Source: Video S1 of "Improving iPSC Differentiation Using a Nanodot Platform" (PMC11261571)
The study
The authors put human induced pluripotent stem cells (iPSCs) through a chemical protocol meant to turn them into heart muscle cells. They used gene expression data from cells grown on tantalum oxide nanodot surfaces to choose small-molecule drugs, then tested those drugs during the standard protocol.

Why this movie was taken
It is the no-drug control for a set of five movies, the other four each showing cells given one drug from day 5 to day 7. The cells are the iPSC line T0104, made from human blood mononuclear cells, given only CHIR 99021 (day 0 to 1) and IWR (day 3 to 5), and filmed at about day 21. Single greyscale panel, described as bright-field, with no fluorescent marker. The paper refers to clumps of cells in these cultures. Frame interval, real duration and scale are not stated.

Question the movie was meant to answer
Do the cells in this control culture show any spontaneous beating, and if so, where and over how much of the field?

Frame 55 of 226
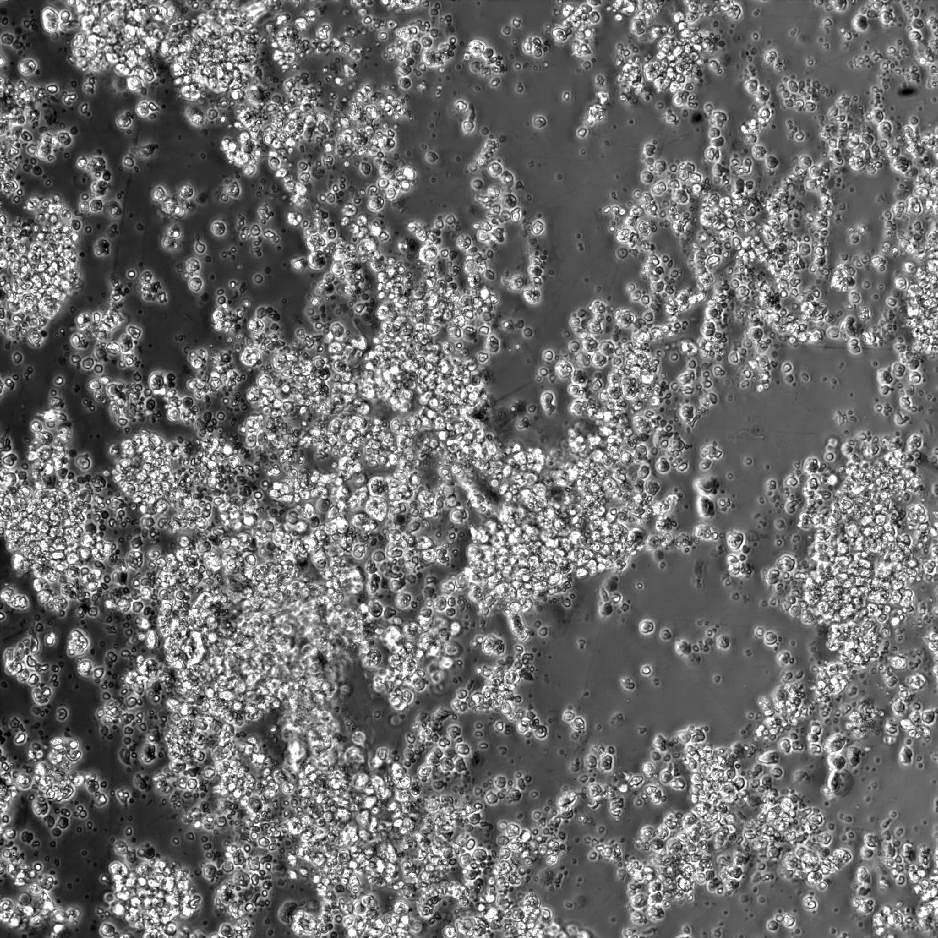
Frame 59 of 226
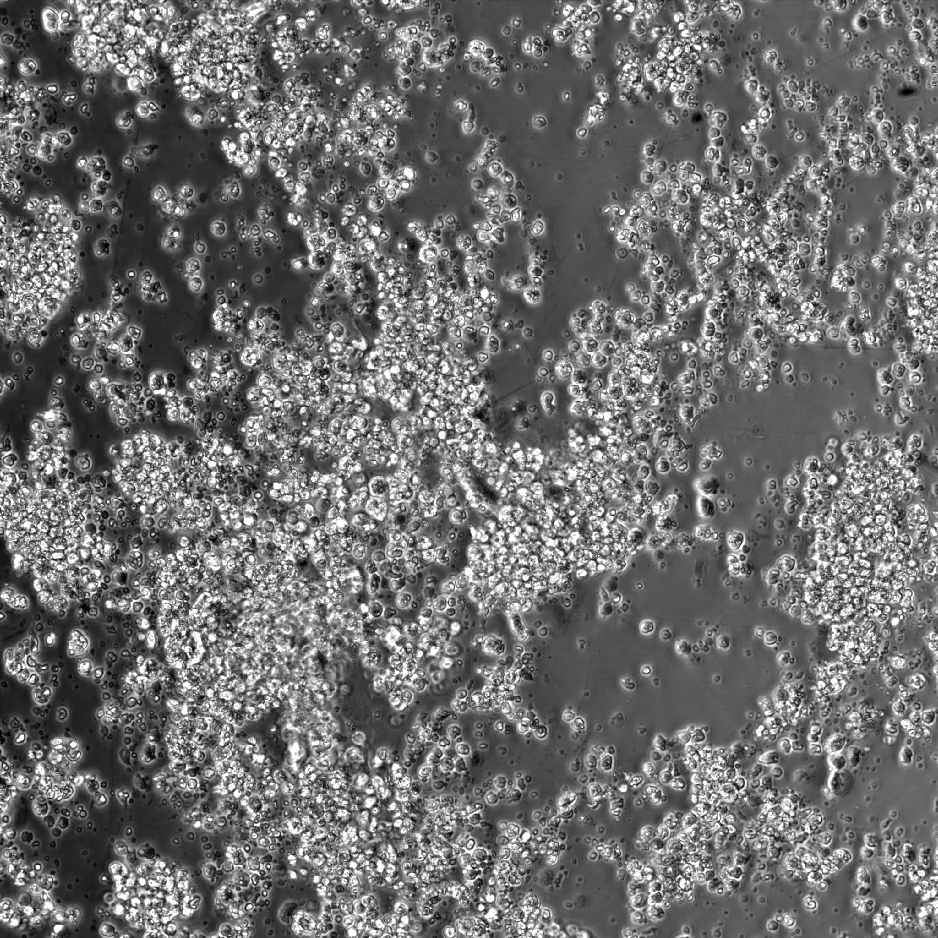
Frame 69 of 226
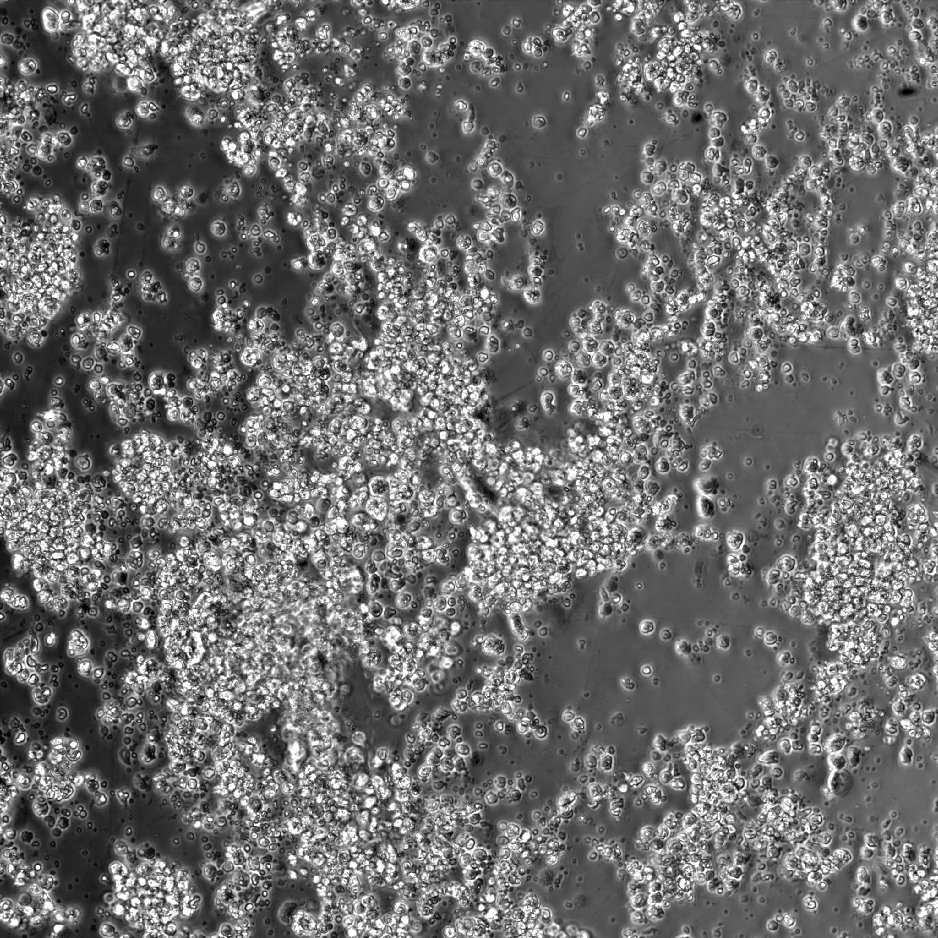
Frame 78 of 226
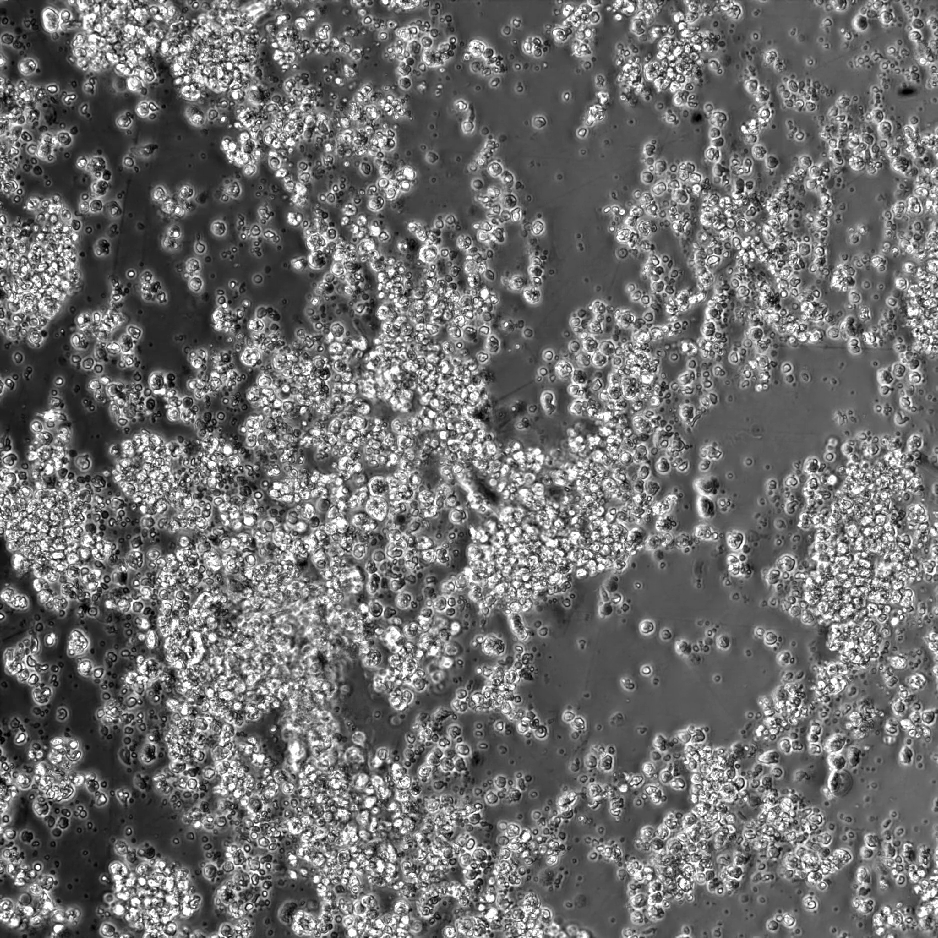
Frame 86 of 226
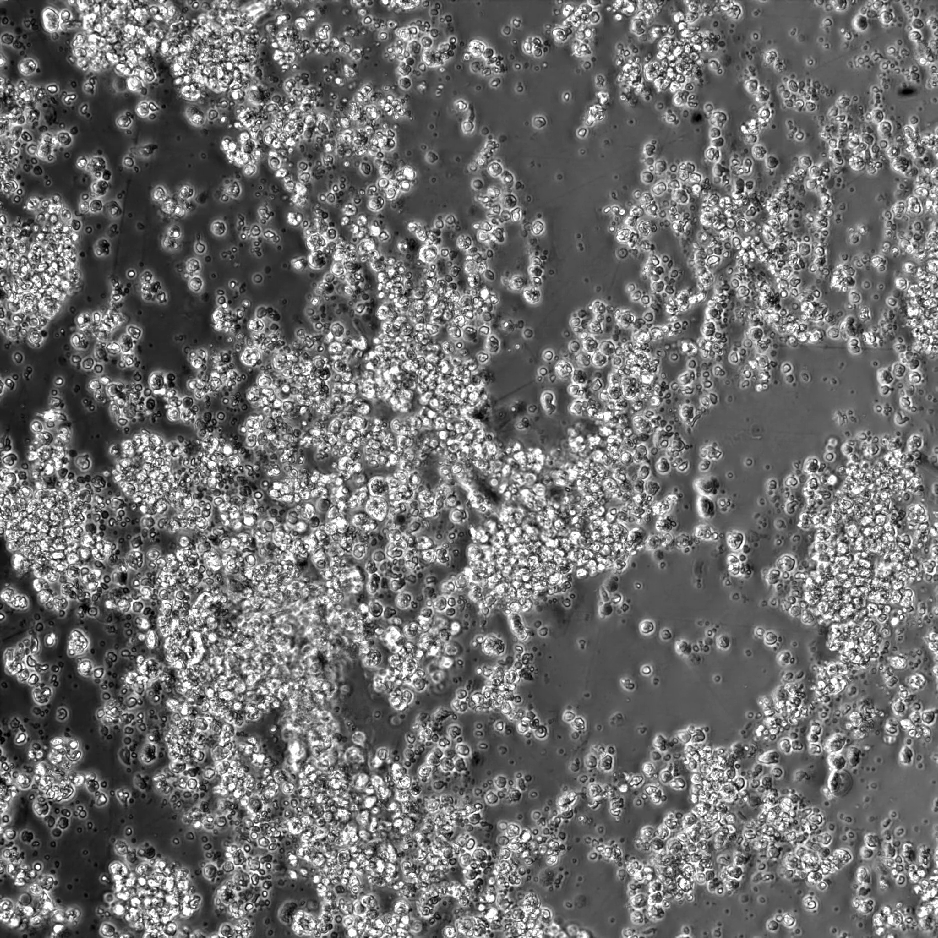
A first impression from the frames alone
Two nearby beating sites drift through each other's phase with no sign of resetting. Edge onsets are near frames 38, 129 and 212; central onsets are near 57, 130 and 200. The edge leads by about 19 frames, then by about one, then follows by about 12. The last two central intervals stay at about 73 and 70 frames although edge beats fall at different points of the central cycle. This argues against one impulse with a fixed delay and against strong entrainment. Dead or passive cells and bare gaps probably isolate two small cardiomyocyte islands. Each site has only three onsets, so weak coupling cannot be excluded.

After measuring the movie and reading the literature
Two heart-cell patches keep separate time
In one dish of poorly converted stem cells, two small patches of heart muscle beat with timing that slides from one beat to the next, although three beats each are too few to tell whether they nudge one another.

In this control culture, two patches of heart muscle beat and keep different time. The larger is central (about 5% of the field); the smaller is a clump cut by the top edge (under 1%). The edge contracts at frames 39, 130 and 212.5, the centre at about 57.5, 130 and 200. So over three paired beats the edge leads by 18.5 frames, coincides, then follows by 12.7. Compression refreshes do not disturb this. The observation is confirmed.

What cannot be settled here is coupling: that needs pacing or a long recording. Three beats per site can only argue against the stronger forms. A fixed delay fails, since the lag changes sign. Each site contracts once while the other rests, and in neither case is the partner pulled. The middle of the gap is still at all five onsets, but some tissue outside the patches shows faint extra change at two of five, perhaps pull or compression. The centre starts from the same spot in all three beats.

The first reader relied on central intervals of 73 and 70 frames. These hardly test resetting, because the edge beat at 130 sits on the boundary of the two cycles and none falls inside. A better test uses a central beat already relaxing at frame 1, reconstructed at about frame -21. The edge beat at 39 then came three quarters through a central cycle of about 78 frames, which nevertheless was the longest of three. The central beat at 200 came late in the edge cycle, and the edge still waited 12.7 frames. Late stimuli shorten the cycle in human iPSC heart-cell spheroids (PMC12900431), so prompt capture failed in two of two chances, one of them reconstructed. Weak coupling remains open: the edge interval fell from 90.8 to 82.8 frames, as weak resetting would predict, but the centre was also speeding up.

Why the sites are isolated is untested. A broken trail of unbeating cells crosses the gap, and the edge clump may be paced from outside the field.

Two unlocked rhythms recur in one of three other beating cultures, KPT-330. NSC-663284 and carmofur share one rhythm each; BRD K98 does not beat. One field each says nothing about drug effects on synchrony.

The paper mentions one "small clump" and no timing; Figure 6A is only a still. The biology is familiar: separate heart-cell clusters beat independently and synchronise on contact (PMC8178324), and decoupled subgroups are described in rat cultures (PMC13405318). This is a real but ordinary finding; only the overlooked second rhythm in this culture is new.

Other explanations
1. One impulse with a fixed delay: contradicted by 3 of 3 lags, which differ by 31 frames against about 1 frame of error. About 0.01.
2. Conduction from centre to edge with growing delay (Wenckebach-like): would need delays of 60 (from a reconstructed beat), 72 and 83 frames, the last longer than the 70-frame central interval; spread within the central patch is about 1.2 frames. Implausible, not strictly excluded. About 0.04.
3. Weak phase modulation between separate pacemakers: not excluded; 2 of 2 edge intervals change in the predicted sign, but common acceleration does too. About 0.2, a variant of the best explanation.
4. Edge clump paced from tissue outside the frame: quite possible (about 0.4), not testable, and compatible with independence.
5. Common warming or similar speeding both sites: fits this movie; in the KPT-330 movie the left clump speeds up (48.7, 45.3, 45.3) while the right slows (79.0, 83.0), so it is not a general effect of all movies.
6. Splice, drift or compression artefact: rejected for the beats. Below 0.02. Compression may explain the faint change elsewhere.

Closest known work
Nearest: PMC13405318 (opened passages): label-free video of neonatal rat cardiomyocyte clusters; populations split into local synchronous subgroups, some largely decoupled. Same: clusters out of time in one field. Differs: rat primary cells; beat-by-beat phase drift not seen in the passages read.
PMC8178324 (opened passages): two hES-cardiomyocyte clusters have different intervals before contact, share one on contact, and part again after cutting. Same principle, shown causally.
PMC3123623 (opened passages): two cardiomyocytes not in contact beat independently, synchronise through a fibroblast, and can lose synchrony again. Differs: single cells on a chip.
PMC12900431 (opened passages): phase-response curves of hiPSC-cardiomyocyte spheroids; supplies the resetting expected here.
PMC4710702 (opened passages): regional calcium synchrony varies within iPSC-cardiomyocyte clusters.
What is left as new: only this instance, a second rhythm in this low-yield T0104 control that the paper describes as one clump.

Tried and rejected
Spliced or repeated frames and drift: only codec refreshes found. Third beating site: none found. Fixed-delay conduction: rejected. Tug or hidden motion along the cell trail, against 35 sham windows: none mid-gap, but faint excess change elsewhere at some onsets, so my earlier "nothing outside moves" was narrowed. First registration script failed and was replaced by local least-squares displacement. Automatic clustering of the other movies was contaminated by codec refreshes and replaced by hand-placed regions. In si_006 the tissue between the two sheets moves in a mixed way that was not resolved.

